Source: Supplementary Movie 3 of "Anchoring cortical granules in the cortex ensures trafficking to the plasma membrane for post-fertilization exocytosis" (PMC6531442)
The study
The authors film cortical granules, secretory vesicles about 200 nm across, in living mouse eggs. After fertilization these granules release ovastacin, an enzyme that cleaves ZP2 in the zona pellucida, the coat around the egg. The study asks how the granules are positioned and moved near the plasma membrane before release.

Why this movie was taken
It is part of the basic description of granules in eggs carrying the ovastacin-mCherry transgene, with no other mutation stated. The zona pellucida was removed and the egg was activated with SrCl2, without sperm, to trigger exocytosis. Red is ovastacin-mCherry, marking cortical granules; green is the dye CellMask, marking the plasma membrane. Live super-resolution imaging (iSIM) at 37 °C; volumes in 0.2 µm steps every 10 s for 5 min. One merged panel shows an XZ projection, a side view spanning about 8 µm in depth. The clock runs from 0 to 300 s; scale bar 5 µm.

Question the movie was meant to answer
Where are the granules relative to the plasma membrane and the deeper cytoplasm, and how, if at all, do they move during these five minutes?

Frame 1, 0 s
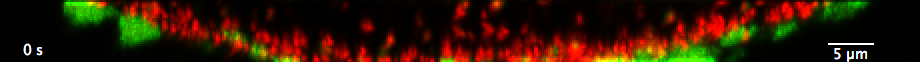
This is the underside of a mouse egg, seen from the side as a shallow bowl: CellMask marks the plasma membrane, and ovastacin-mCherry marks the cortical granules inside it. Before fertilization, a mouse egg waits in metaphase II with these granules stocked in its actin-rich cortex. Sperm normally triggers calcium oscillations that drive the granules to fuse with the membrane, and the released ovastacin cleaves ZP2 so that further sperm cannot bind the zona. Here strontium substitutes for sperm in evoking calcium rises, and with the zona removed the egg surface lies bare. The experiment asks whether granules already sit at the membrane or must travel there.

At 0 s the egg holds most of its granules in a crowded band roughly 1–2 µm deep that follows the membrane's curve, while a smaller population is scattered several micrometres inward, some of it clustered. The store is therefore still largely intact and already cortical. Where the two labels overlap, granules lie close to the membrane, but axial blur prevents this from proving docking. CellMask is patchy, with thick outer patches on the flanks that are probably membrane folds or microvilli-rich areas. One frame cannot show movement or release.

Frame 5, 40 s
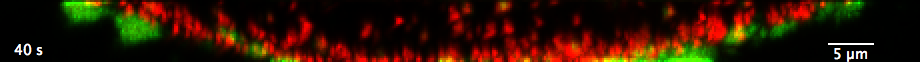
The egg keeps its cortical granule store in place over these 40 s, while some granules deeper in the cytoplasm change position. The ovastacin-mCherry band still follows the CellMask-labelled membrane without thinning or opening a gap, so no large-scale release is visible. Isolated losses could be hidden, because the projection stacks many granules.

The clearest movement is just inside the band, left of the bowl's base. A clump of granules first jostles in place, then between 20 and 30 s part of it extends about 1 µm inward, and by 40 s it is a separate bright cluster. Granules can therefore move away from the membrane as well as toward it. That is roughly 0.1 µm/s if it is the same material; at 10 s sampling, a neighbour entering the projection could look similar. The shift is local while the membrane stays still, which argues against whole-egg drift. Actin-based transport is a plausible cause, since it carries vesicles in mouse oocytes, but random motion in the cytoplasm remains possible.

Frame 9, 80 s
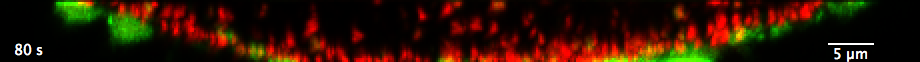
The egg still keeps its cortical store, but the deeper granules show stop-and-go movement. One ovastacin-mCherry spot several micrometres above the base travels about 2.7 µm, mostly sideways, between 40 and 60 s (roughly 0.14 µm/s if it is the same granule), then stays nearly still to 80 s. A run followed by a pause hints at cytoskeletal transport, though one track sampled every 10 s cannot exclude random motion.

Granules near the membrane mostly rearrange locally. On the right flank, a packed clump loosens into separable granules by 60 s and regroups, staying beside the CellMask signal, while a small spot next to it moves inward about 1 µm and is lost near the top of the imaged depth. That loss is not evidence of exocytosis, as the spot was leaving the membrane.

The membrane is not wholly still: the left flank creeps outward by about half to just under 1 µm, while the base and the right flank hold their places. The spreading is therefore one-sided so far; the soft, zona-free egg may be settling or flattening on that side, but nothing here reports the cause.

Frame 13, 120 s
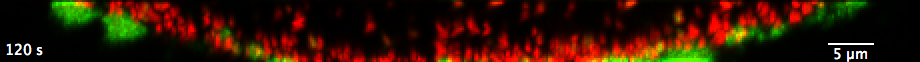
The egg now shows granules moving toward the membrane, which complements the inward movement seen earlier. Just left of the cell's midline, ovastacin-mCherry signal that lies near the top of the imaged depth at 90 s is found lower in each volume. By 120 s it has descended a little over 2 µm and meets a column of granules rising from the cortical band. If this is one granule or small cluster, it averages roughly 0.07 µm/s; crowding and 10 s sampling leave its identity uncertain. It stops short of the membrane, so this could be delivery toward the cortex but is not docking or release. Three successive steps in one direction favour transport, probably actin-based; in maturing mouse oocytes, actin also drives fast, randomly directed granule motion (PMC5187413), so a chance run remains possible.

Farther left, another deep spot does the opposite: it rises about 1.5 µm inward between 80 and 110 s, then shifts over 1 µm sideways. Granules therefore move both ways at once, with no collective inward or outward flow. The cortical store remains continuous beside CellMask, without visible large-scale loss. The left flank moves outward only a few tenths of a micrometre, and the right stays in place.

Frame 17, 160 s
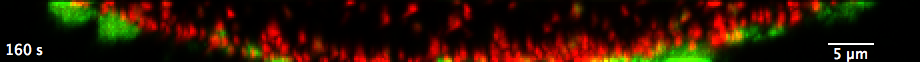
The egg brings a bright deep cluster of granules to the inner edge of its cortical store, moving in steps. Left of the bowl's base, this ovastacin-mCherry cluster shifts about 1.2 µm between 120 and 130 s, pauses to 140 s, moves a similar distance by 150 s, then slows on top of a tuft of cortical granules. Most of its 2.5–3 µm path runs along the cortex toward the left flank; under 1 µm is toward the membrane. Each run averages at least 0.1 µm/s. Two runs in the same direction around a pause suggest intermittent actin-based transport, though capture by the cortical network or slow cytoplasmic drift could contribute. The cluster persists at 160 s about 2 µm inside the membrane, so it has joined the store rather than docked or fused.

Near the midline, the granule column shortens and its neighbours remain deep, so the earlier descent did not lead to visible delivery. The cortical band persists without large-scale loss. The left flank again creeps outward about half a micrometre.

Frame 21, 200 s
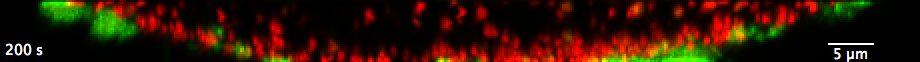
The egg moves its deep granules independently of one another. Left of the midline, two ovastacin-mCherry spots lie almost side by side until 180 s, then separate from about 2 to 5.5 µm by 200 s. The left one covers roughly 2.5 µm in 20 s and the right about 1.5 µm the other way. Opposite movement rules out egg drift or one shared cytoplasmic stream for this pair, and probably reflects motor-driven transport on differently oriented actin tracks. Just right of the midline, a granule appears about 2 µm closer to the membrane at 180 s, if it is the same one, then stays nearly still and remains undocked.

The cluster I described as having joined the store is only loosely held: it rises about 0.7 µm inward by 170–180 s, then sinks back. On the right, another deep body carrying both ovastacin-mCherry and CellMask enters the imaged depth. Similar bodies have been present among the deep granules since the first volume, whereas most deep granules carry almost no CellMask, so these few form a distinct minority. They may be internalized membrane beside granules or compartments holding granule cargo; projection overlap is a weaker explanation for bodies that persist. The cortical band shows no large-scale loss, and the left flank spreads almost another micrometre.

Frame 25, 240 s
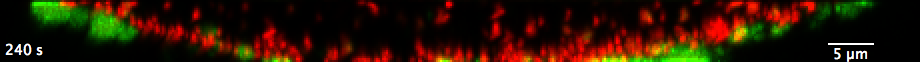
The egg may move a single deep granule or small cluster to the edge of its cortical store. Just left of the midline, an ovastacin-mCherry signal high in the imaged depth stretches obliquely at 210 s, probably because it moved while the stack was being acquired. It shifts just over 1 µm by 220 s, drops over 2 µm by 230 s, and at 240 s lies about 1 µm above the base. If it is one object, it descends about 4 µm in 30 s, with a fast step near 0.3 µm/s. That burst favours motor-driven transport over slow drift, but the step is longer than the distance to neighbouring granules, so a swap of identity is possible, and the membrane here is barely imaged, so docking cannot be judged.

Neighbours right of the midline stay undocked at similar depth, so delivery, if it is that, is individual. On the right flank, a granule clump compacts beside CellMask. Deep double-labelled bodies persist, making chance overlap less likely. The cortical store shows no large-scale loss; the left flank's outer edge moves outward by about 1 µm over these 40 s, roughly half of it between 220 and 230 s.

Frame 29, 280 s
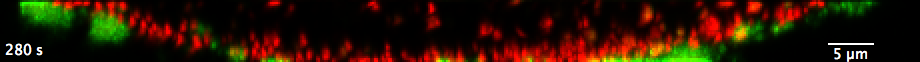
The egg loses a granule cluster from the edge of its cortical store into the deeper cytoplasm. Left of the bowl's base, the ovastacin-mCherry cluster, probably the one that arrived by 160 s, swings about 1.5 µm sideways and slightly inward by 250 s, then swings back while still rising. Between 260 and 270 s it runs about 1.8 µm inward, and by 280 s only its edge remains at the top of the imaged depth. The tuft beneath persists, so the cluster's disappearance is departure rather than exocytosis. My earlier "joined the store" therefore described a temporary stop. Swinging before a directed run would fit a cluster released from cortical actin and then pulled by motors, but this is a guess.

A deep pair near the midline shifts left from 260 to 270 s, the upper spot by about 2.4 µm and the lower by about 1.3 µm, while neighbours to its right stay at similar depth. The granule that may have descended by 240 s can no longer be distinguished from the basal band. The store shows no large-scale loss, and the left flank's outer edge spreads over 1 µm.

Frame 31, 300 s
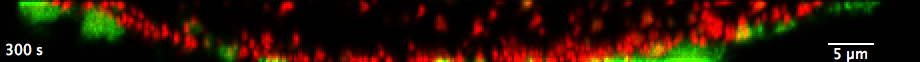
The egg ends the five minutes with its cortical granule store still in place, while individual deep granules keep moving independently. Just right of the midline, an ovastacin-mCherry spot rises by about half a micrometre by 290 s, then shifts about 0.9 µm left. Farther right, a second spot lies about 2 µm farther left at 290 s, if it is the same one, then moves partly back and stretches obliquely by 300 s, either moving during the scan or separating into two. A pair near the midline parts, its lower spot drifting about 0.7 µm right and its upper spot about 1 µm left. The cluster that left the cortical tuft probably remains at the top of the imaged depth, sliding roughly 1.5 µm sideways, which supports departure rather than exocytosis.

On the left flank, inner CellMask patches and adjacent cortical granules shift outward together by roughly 0.5–1 µm, so these granules probably ride with the cortex as the egg spreads; the outermost patch has nearly stopped. The granule band there is now thinner than at 0 s, about 1.1 against 1.6 µm, while the right flank's is unchanged. Most granules therefore lie in a membrane-following band, while deeper ones move intermittently in both directions. No large-scale release appears, though isolated fusions could be hidden and calcium was not recorded.

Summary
A mouse egg waits for fertilization with cortical granules stocked in its actin-rich cortex; calcium rises then drive exocytosis, releasing ovastacin to cleave ZP2. In this strontium-treated egg, ovastacin-mCherry granules formed a band about 1–2 µm deep along the CellMask-labelled membrane from 0 to 300 s, with no obvious large-scale release. Total ovastacin-mCherry signal fell by only about 13%, which bleaching, granules leaving the imaged depth or scattered release could each explain. Other ovulated mouse eggs begin exocytosis about 16 minutes after strontium is added (PMC6310882), so five minutes may simply be too early. Deeper granules moved singly or in clusters, pausing between runs of typically about 0.1 µm/s. Some moved inward (20–40 s), some sideways (40–60 s) and some toward the cortex (90–120 s), while a neighbour rose inward (80–110 s). One possible single granule descended about 4 µm between 210 and 240 s, with a step near 0.3 µm/s. A cluster that reached the inner edge of the cortical store by 160 s left inward by 280 s, so arrival there was reversible. Neighbours separating in opposite directions (180–200 s) argue against shared flow and probably reflect actin-based transport. Meanwhile the left flank's outermost edge spread outward by nearly 5 µm, its base by about 1 µm, and the right flank stayed within about 1 µm, so the egg probably flattened or settled unevenly.

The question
Partly answered. Location is clear at the population level: from 0 to 300 s most granules lie in a band following the membrane, with a minority scattered several micrometres inward. Movement is also visible: band granules mostly rearrange locally or shift with the spreading cortex (290–300 s), while deeper ones move intermittently inward (270–280 s), sideways (40–60 s) and toward the cortex (90–120 s, and possibly 210–240 s). Identities are uncertain because the projection stacks granules and sampling is every 10 s. The movie cannot resolve docking, and the base membrane is barely imaged. It shows no clear exocytosis, and without an actin label or perturbation it cannot identify what holds or moves granules. A companion film from this study, with an actin probe, shows a granule travelling about 2.4 µm in 20 s to an actin structure and lingering there, so actin-based runs at this speed are plausible.

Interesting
First, the cluster that stopped at the cortical store and left between 160 and 280 s suggests that capture is reversible, perhaps through weak cortical actin tethering. Confidence is moderate, because its identity is inferred. Photoconverting single clusters and tracking them in 3D, with and without actin or myosin inhibition, would test this.

Second, the left-flank band thins from about 1.6 to 1.1 µm, mostly after 160 s, while the right flank's holds near 1.9 µm; this qualifies my earlier statements that the store was unchanged. The flank's summed ovastacin-mCherry falls proportionally less, by roughly a tenth or less for most choices of where the flank ends, so spreading granules over more membrane is a likelier cause than local release, though granules leaving the projection could contribute. Confidence is high for thinning and low to moderate for its cause. Counting granules in the full volumes alongside a calcium reporter and an exocytosis probe would separate these.

Third, a few deep bodies carry both labels throughout, from 0 to 300 s, while most deep granules carry almost no CellMask. They might be internalized membrane or compartments containing granule cargo. Confidence is moderate that they are real and low for what they are. Single-slice colocalization, an endocytic tracer and correlative electron microscopy would test this.

